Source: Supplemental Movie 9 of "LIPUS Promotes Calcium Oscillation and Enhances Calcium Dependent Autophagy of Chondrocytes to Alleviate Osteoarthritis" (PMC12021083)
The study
The authors apply LIPUS to cultured mouse chondrocytes, zebrafish larvae and mice with surgically induced osteoarthritis, and study calcium signalling, autophagy and cartilage matrix.

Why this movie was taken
It belongs to a set of three (Movies 9-11) comparing LIPUS alone, adenophostin A alone (AdA, an IP3 receptor agonist) and both together. The on-screen labels show that LIPUS was used; from the order in the text this is probably LIPUS alone, but the combination cannot be excluded. The cells are primary chondrocytes from the knees of newborn mice, in the paper's IL-1β inflammatory model. They are loaded with Fluo-4 AM (green, brighter when cytosolic calcium rises). Single panel, widefield fluorescence, one image every 0.5 s. A label gives the phase relative to LIPUS (1.5 MHz, 30 mW/cm², 20% duty cycle); a min:sec clock reads 09:56 at the end. No scale bar is visible in the two frames checked.

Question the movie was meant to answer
How does calcium in individual chondrocytes behave over the recording, and does it differ between phases or between cells?

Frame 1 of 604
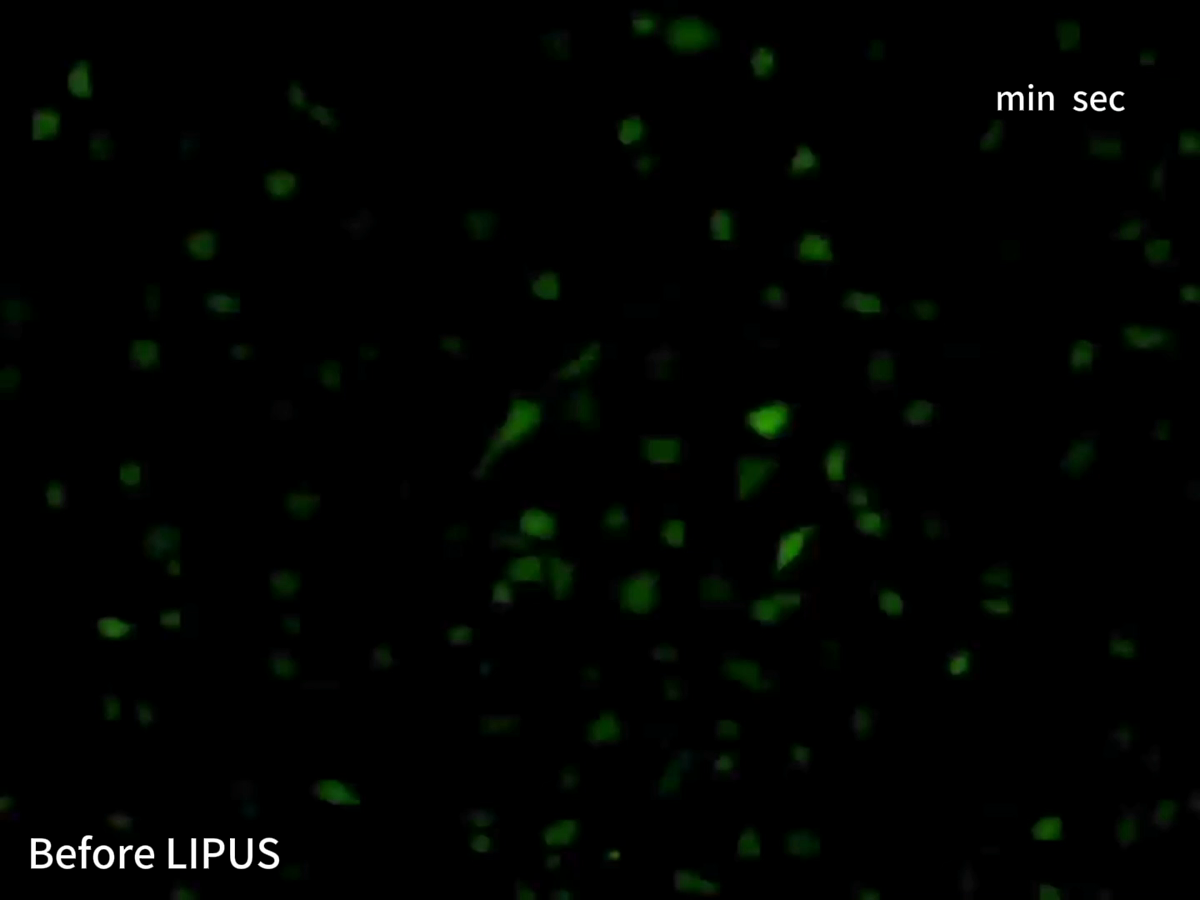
These primary mouse chondrocytes, cells that in cartilage build and maintain collagen- and aggrecan-rich matrix, are still in the pre-stimulation phase, and most keep cytosolic calcium low enough that Fluo-4 is dim. Chondrocytes generally hold free calcium near 100 nM by pumping it into the ER through SERCA and out across the plasma membrane. Mechanical load can raise it by opening channels such as Piezo1 and TRPV4, or through ATP release and P2Y receptors, whose IP3 opens ER receptors, the target of AdA. Calcium signals in turn influence autophagy and matrix genes, and IL-1β pushes the cells toward matrix breakdown. The experiment asks whether ultrasound, a gentle mechanical input, engages this machinery.

The cells lie scattered, mostly as separate compact bodies, with a few spindle-shaped or tapered ones that may be more spread or partly dedifferentiated. Few appear to touch, so any coordinated response would more likely reflect the shared stimulus or a diffusible signal than gap junctions. Fluo-4 brightness already differs between cells, and one rounded cell near the centre stands out. That cell could be in a spontaneous transient, but Fluo-4 is not ratiometric, so uneven dye loading or cell thickness could explain the spread equally well. One frame cannot separate these; each cell's change from its own baseline will.

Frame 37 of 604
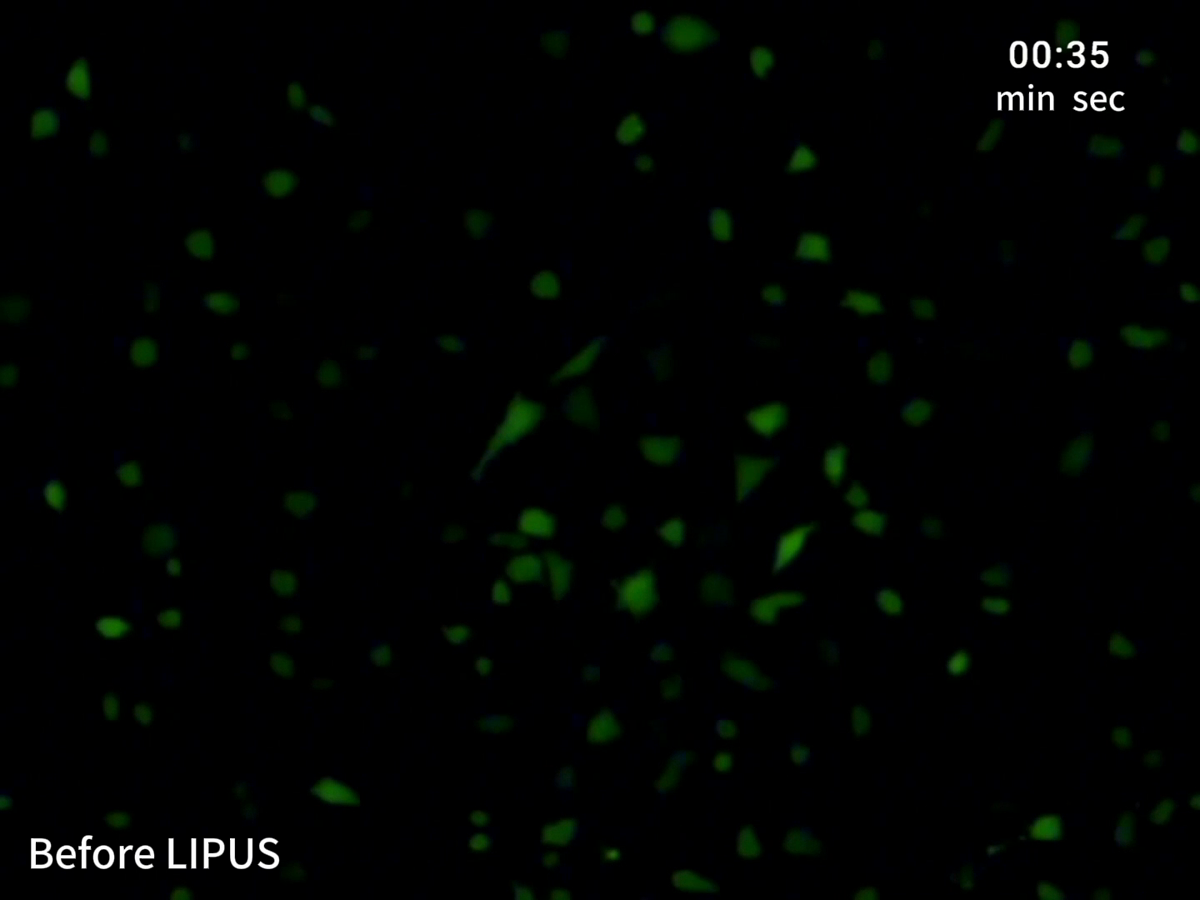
A few chondrocytes already change calcium on their own in these 35 s, while most stay at rest. The bright rounded cell near the centre is clearing calcium: its Fluo-4 signal falls steadily by about 40%, while the spindle-shaped cell below it stays bright. Bleaching or a shared focus change should have dimmed both, so the rounded cell was probably on the falling side of a spontaneous transient, which favours that option from the first note. Its rise came before the recording. A fall over tens of seconds fits SERCA and plasma-membrane pumps outrunning a waning ER release or calcium entry, but Fluo-4 cannot show which.

In the opposite direction, a small cell at the far left doubles its signal between about 00:13 and 00:31, and the star-shaped cell below the centre climbs by roughly 40% over the whole interval. The bright lower-right cell begins a slow rise near the end. Most other cells hold their own levels, so their differences more likely reflect dye loading, thickness or stable resting calcium. Such frequent, unsynchronised activity before LIPUS means a later flash in one cell cannot be credited to ultrasound.

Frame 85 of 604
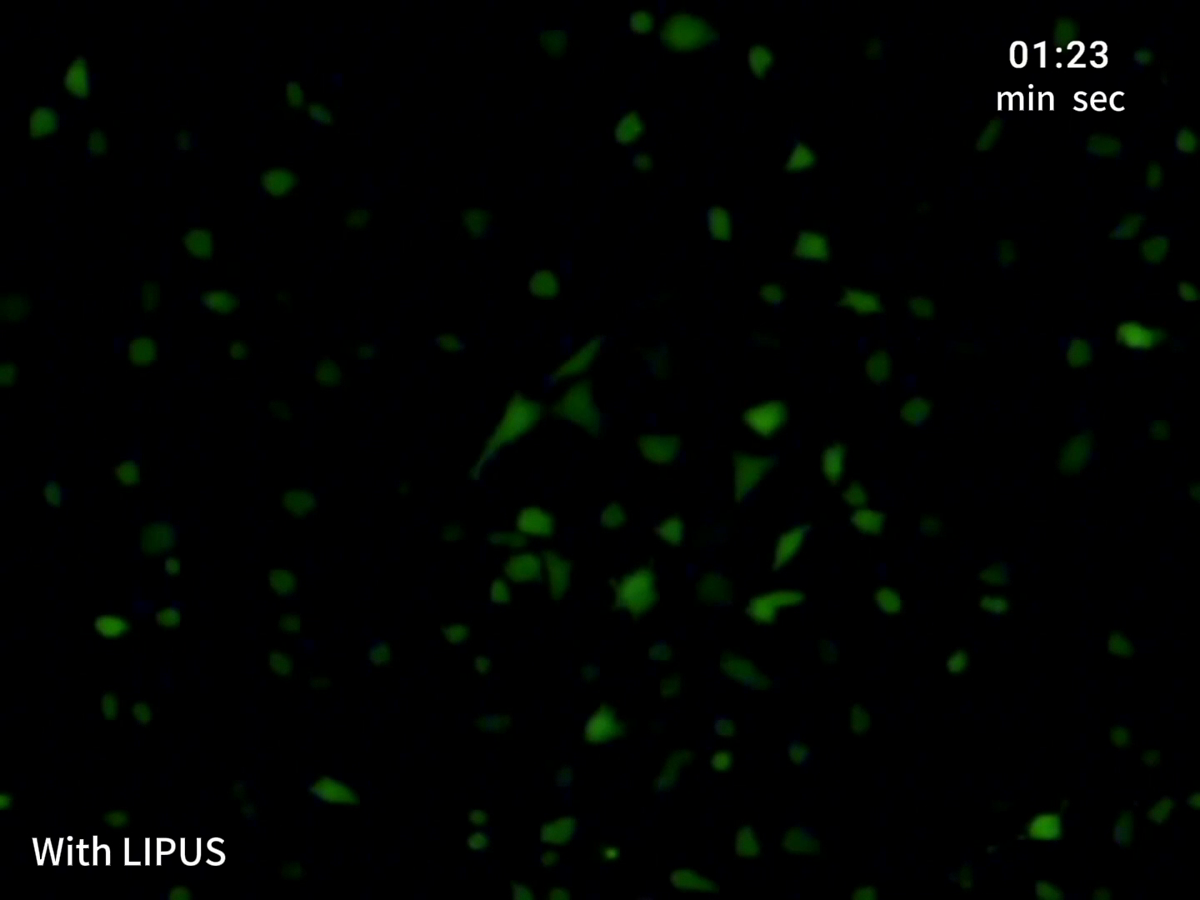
LIPUS begins at 00:59, and a minority of chondrocytes raise calcium around that moment, but several start before the switch. A small rounded cell just right of the central cluster doubles its Fluo-4 signal between 00:51 and 00:59, then clears most of it in about 15 s. The elongated cell near the right edge, an angular cell in the lower centre and the bright lower-right cell are also rising before 00:59; the right-edge cell then more than doubles by 01:23. Only after the switch do the dim triangular cell beside the elongated cells (from about 01:03) and the rounded cell above the spindle (from about 01:17) rise. The latter is the cell that cleared calcium earlier. Meanwhile the spindle cell and the small far-left cell dim, so a shared focus or illumination change cannot explain the pattern.

If ultrasound opened mechanosensitive channels equally in every cell, a near-synchronous rise after onset would be expected. Staggered rises, some ahead of the stimulus, fit ER release crossing threshold at different times in already active cells, unless the label lags the transducer. Most cells hold their baseline, so a LIPUS effect is not yet shown.

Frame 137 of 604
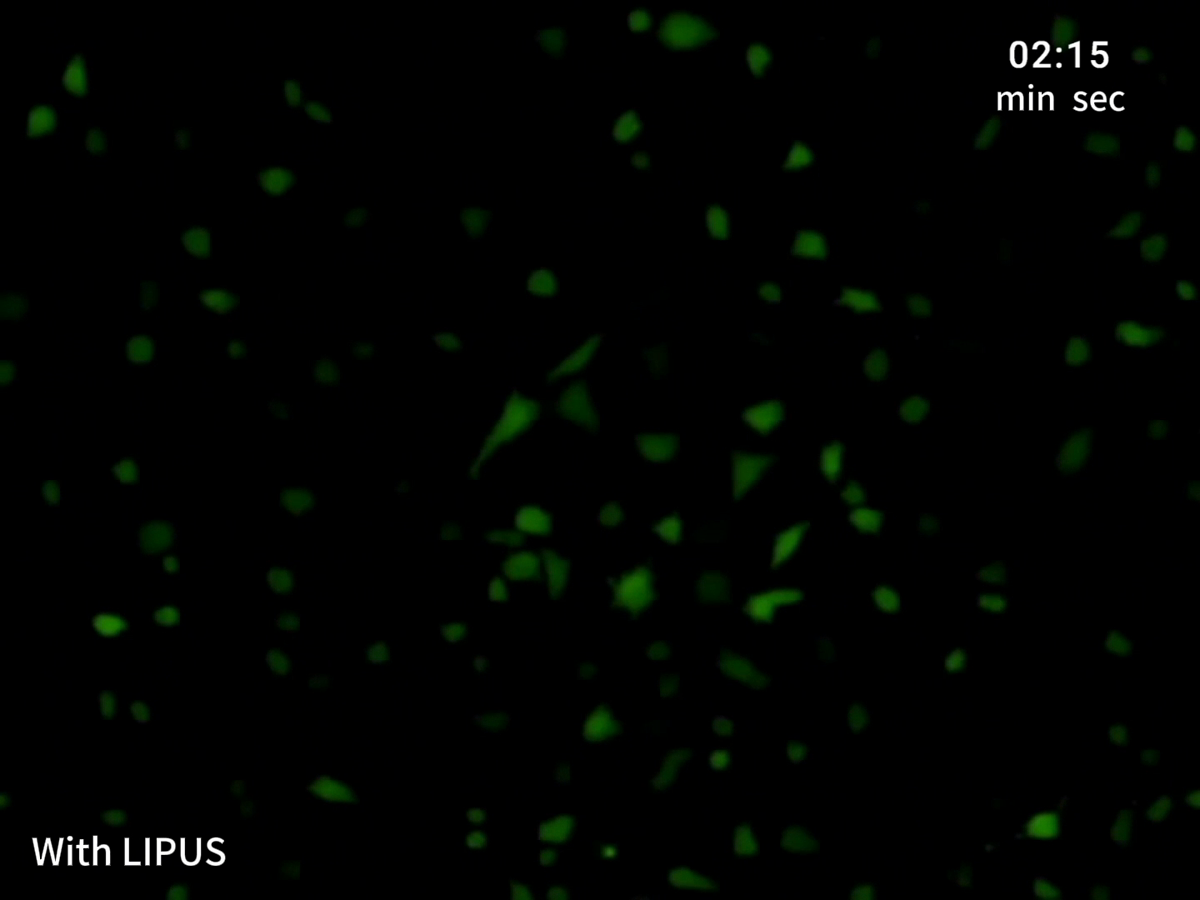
About a minute into LIPUS, most chondrocytes hold their level, several earlier responders clear calcium, and one new cell fires. A cell in the upper left corner nearly doubles its Fluo-4 signal between about 01:25 and 01:37, then declines. The rounded cell above the broad triangular cell peaks at about 01:31 and falls back by 02:15. The cell near the right edge also fades, while the bright cell at the lower right and most of the central cluster change little. Neighbours at steady brightness argue against bleaching, so the falling cells are probably clearing calcium through SERCA and plasma-membrane pumps as release or entry wanes.

The rounded cell has now completed a second transient, the first having ended before LIPUS. That suggests repeated ER release and refilling, or intermittent calcium entry, in an already active cell. Its falling calcium while ultrasound continues shows that stimulation does not hold it at a plateau. One new responder half a minute into stimulation is no more than the earlier spontaneous activity would give. No coordinated population response is visible yet, although a delayed one remains possible.

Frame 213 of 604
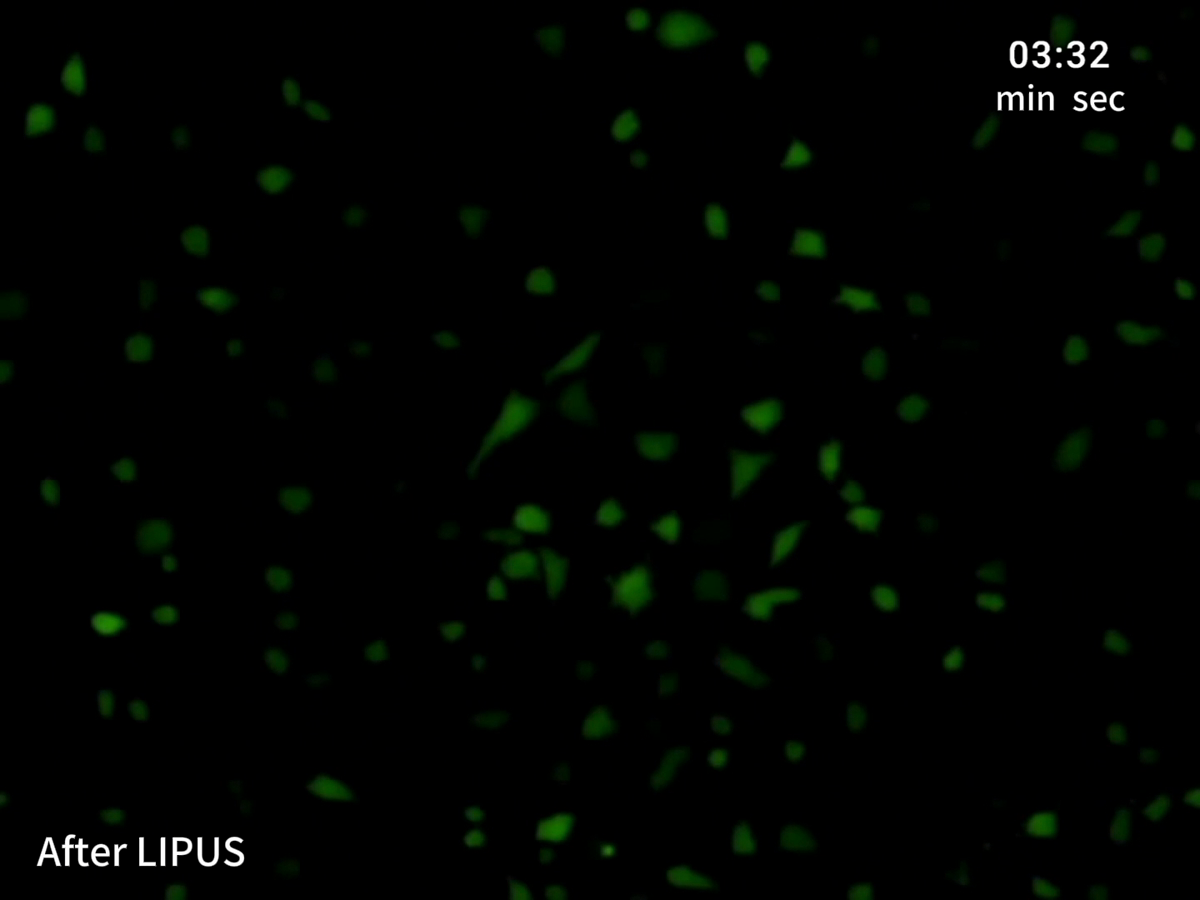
The chondrocytes pass through the end of LIPUS, at 02:59, without a shared calcium response: the typical cell keeps the same Fluo-4 level on both sides of the switch. If ultrasound had been sustaining calcium entry or ER release across the population, stopping it should have let many cells fall together as their pumps caught up. The delayed response left open earlier has therefore not appeared during the two minutes of stimulation.

Individual cells still change, in both directions. The bright lower-right cell brightens again at about 02:29, then loses nearly half its signal by 03:32, a decline that begins before LIPUS ends. A cell low in the central field gains about half from 02:50 to 03:13, and the upper-left corner cell fires a second time at about 03:10. The small rounded cell just right of the central cluster doubles near 03:28, as it did just before LIPUS began. The elongated cell near the right edge has returned to its resting level. Rises after the offset could reflect slow IP3 or ATP signalling outlasting the stimulus, but the small rounded cell's earlier flash shows it can fire without ultrasound.

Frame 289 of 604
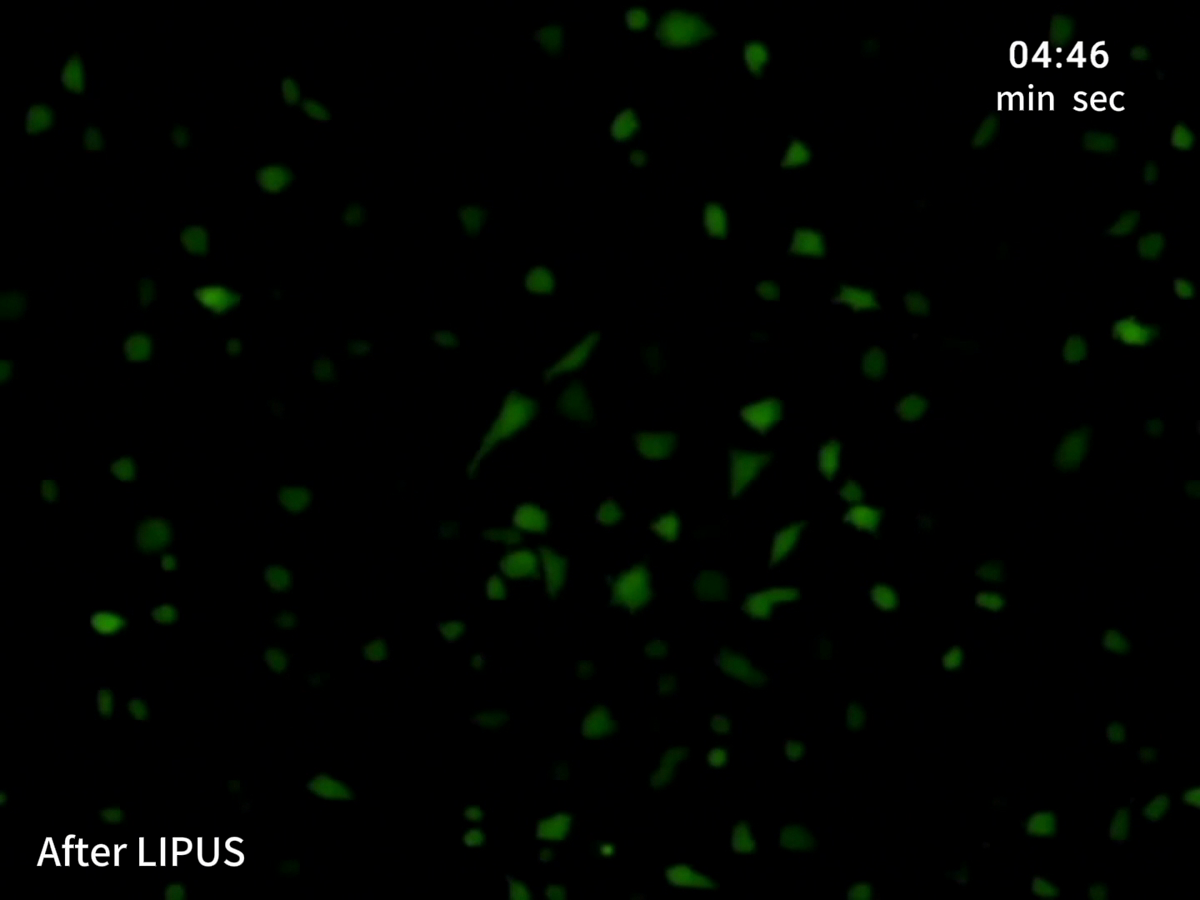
Well over a minute after LIPUS, individual chondrocytes still start calcium rises of their own while most of the population stays at rest. A dim cell near the upper edge more than doubles its Fluo-4 signal at about 03:55 and clears it within 20 s. A tapered cell in the upper left climbs slowly from about 03:50 and doubles by 04:46. On the opposite side, the elongated cell near the right edge holds steady until about 04:25, then doubles by 04:46. This is its second transient; the first began around LIPUS onset. Their neighbours barely change, so focus or illumination cannot explain these rises.

The cells are far apart and start at different times, with no wave crossing the cells between them. This argues against gap-junction spread and for cell-autonomous triggers, probably ER release reaching threshold or intermittent calcium entry. The contrast between a 20 s pulse and a minute-long climb suggests that supply outlasts release in some cells only. Because the right-edge cell fires again without ultrasound, its first rise is weaker evidence for a LIPUS response. Delayed priming remains possible.

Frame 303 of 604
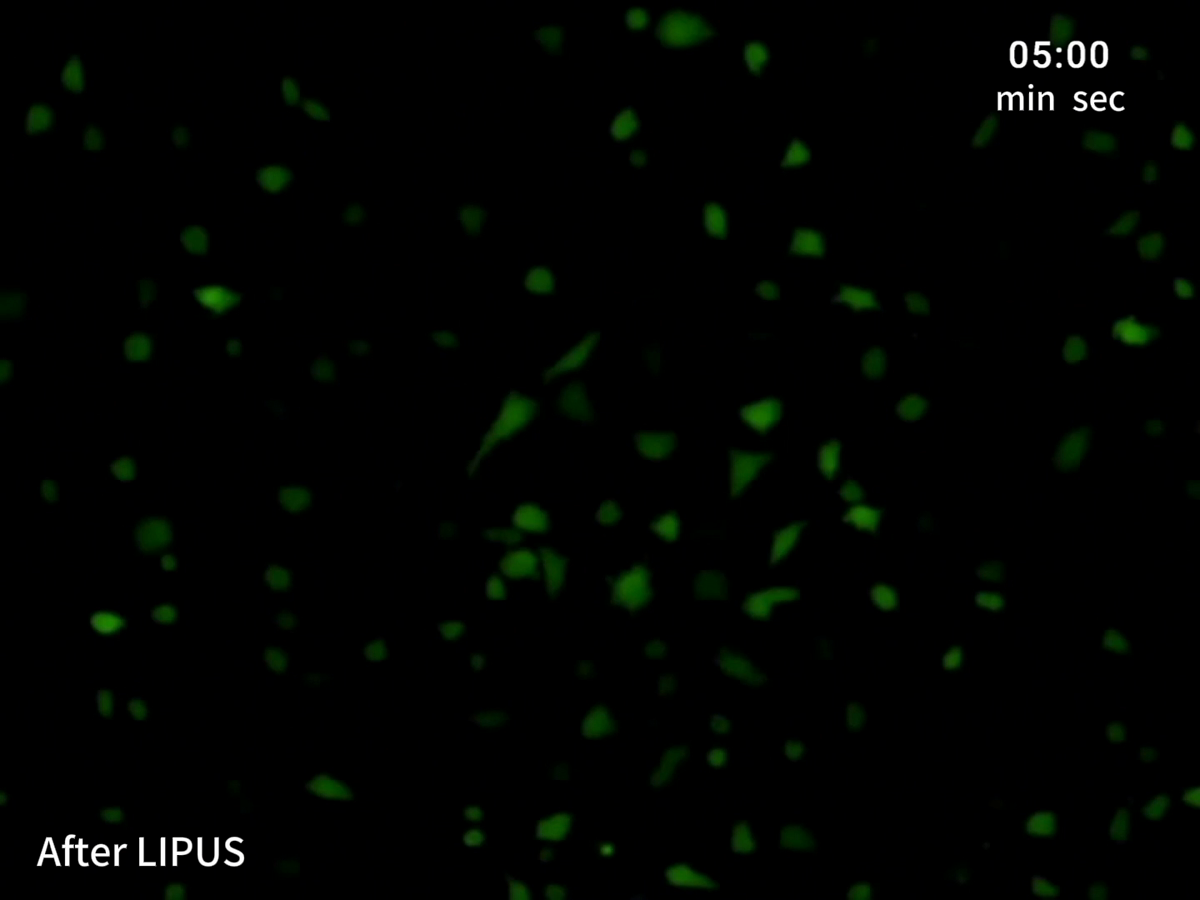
The chondrocytes barely change over these 14 s. Almost every cell keeps its own Fluo-4 level, with no clear new transient and no shared drift two minutes after LIPUS ended.

The two late risers are still raised. The tapered cell in the upper left has levelled off at about twice its earlier brightness, roughly a minute after it began to climb, so its calcium supply is probably close to matching removal by SERCA and plasma-membrane pumps. A brief, single ER release would usually be cleared within tens of seconds, so this longer rise hints at continued IP3-driven release or store-operated entry, although Fluo-4 cannot tell them apart. The elongated cell near the right edge has just passed its peak and slips slightly; it has been up for only about 25 s, which one ordinary transient could explain. Because the other cells stay steady, the differences between them look more like stable resting calcium or dye loading than ongoing signalling, and a delayed population response to LIPUS is still absent.

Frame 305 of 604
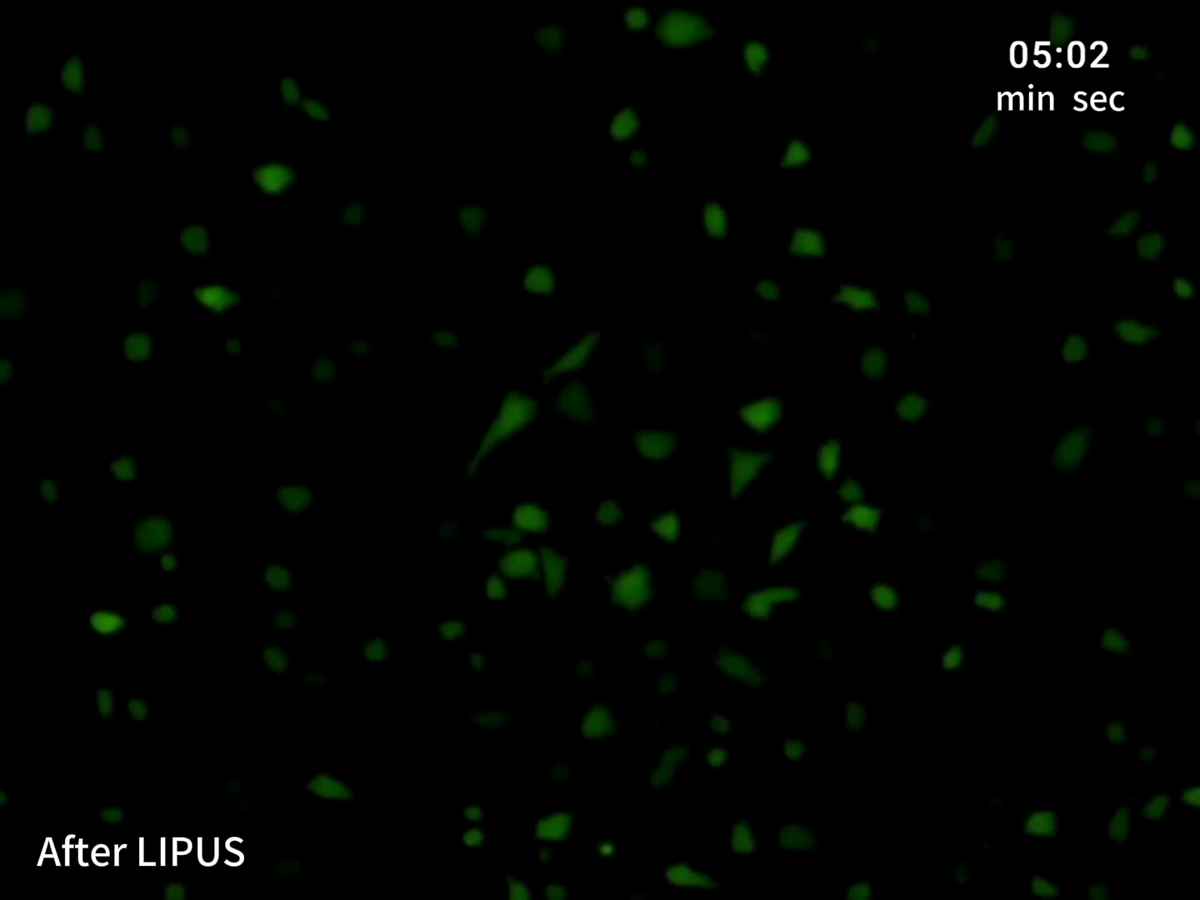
Several widely separated chondrocytes appear to change calcium state within two seconds, in opposite directions, while the rest hold. The elongated cell near the right edge drops from near its peak to its resting Fluo-4 level. A rounded cell in the upper left, above the still-raised tapered cell, brightens by more than half, a nearly invisible cell in the upper right becomes faintly visible, and the tapered cell itself dims slightly.

Opposite changes rule out a lamp or focus shift, and no wave links these cells. A two-second rise is plausible for ER release or channel opening, but this right-edge cell took over half a minute to clear its first transient. The slow drift of the whole field also jumps here by about half a minute's worth, so recording was probably interrupted for roughly that long while the clock ran on. These are then ordinary, asynchronous transients whose rises and falls went unrecorded, and the intervals shown afterwards omit the pause.

Neither the right-edge cell's fall nor the rounded cell's rise can be timed, so this step is no evidence for synchrony.

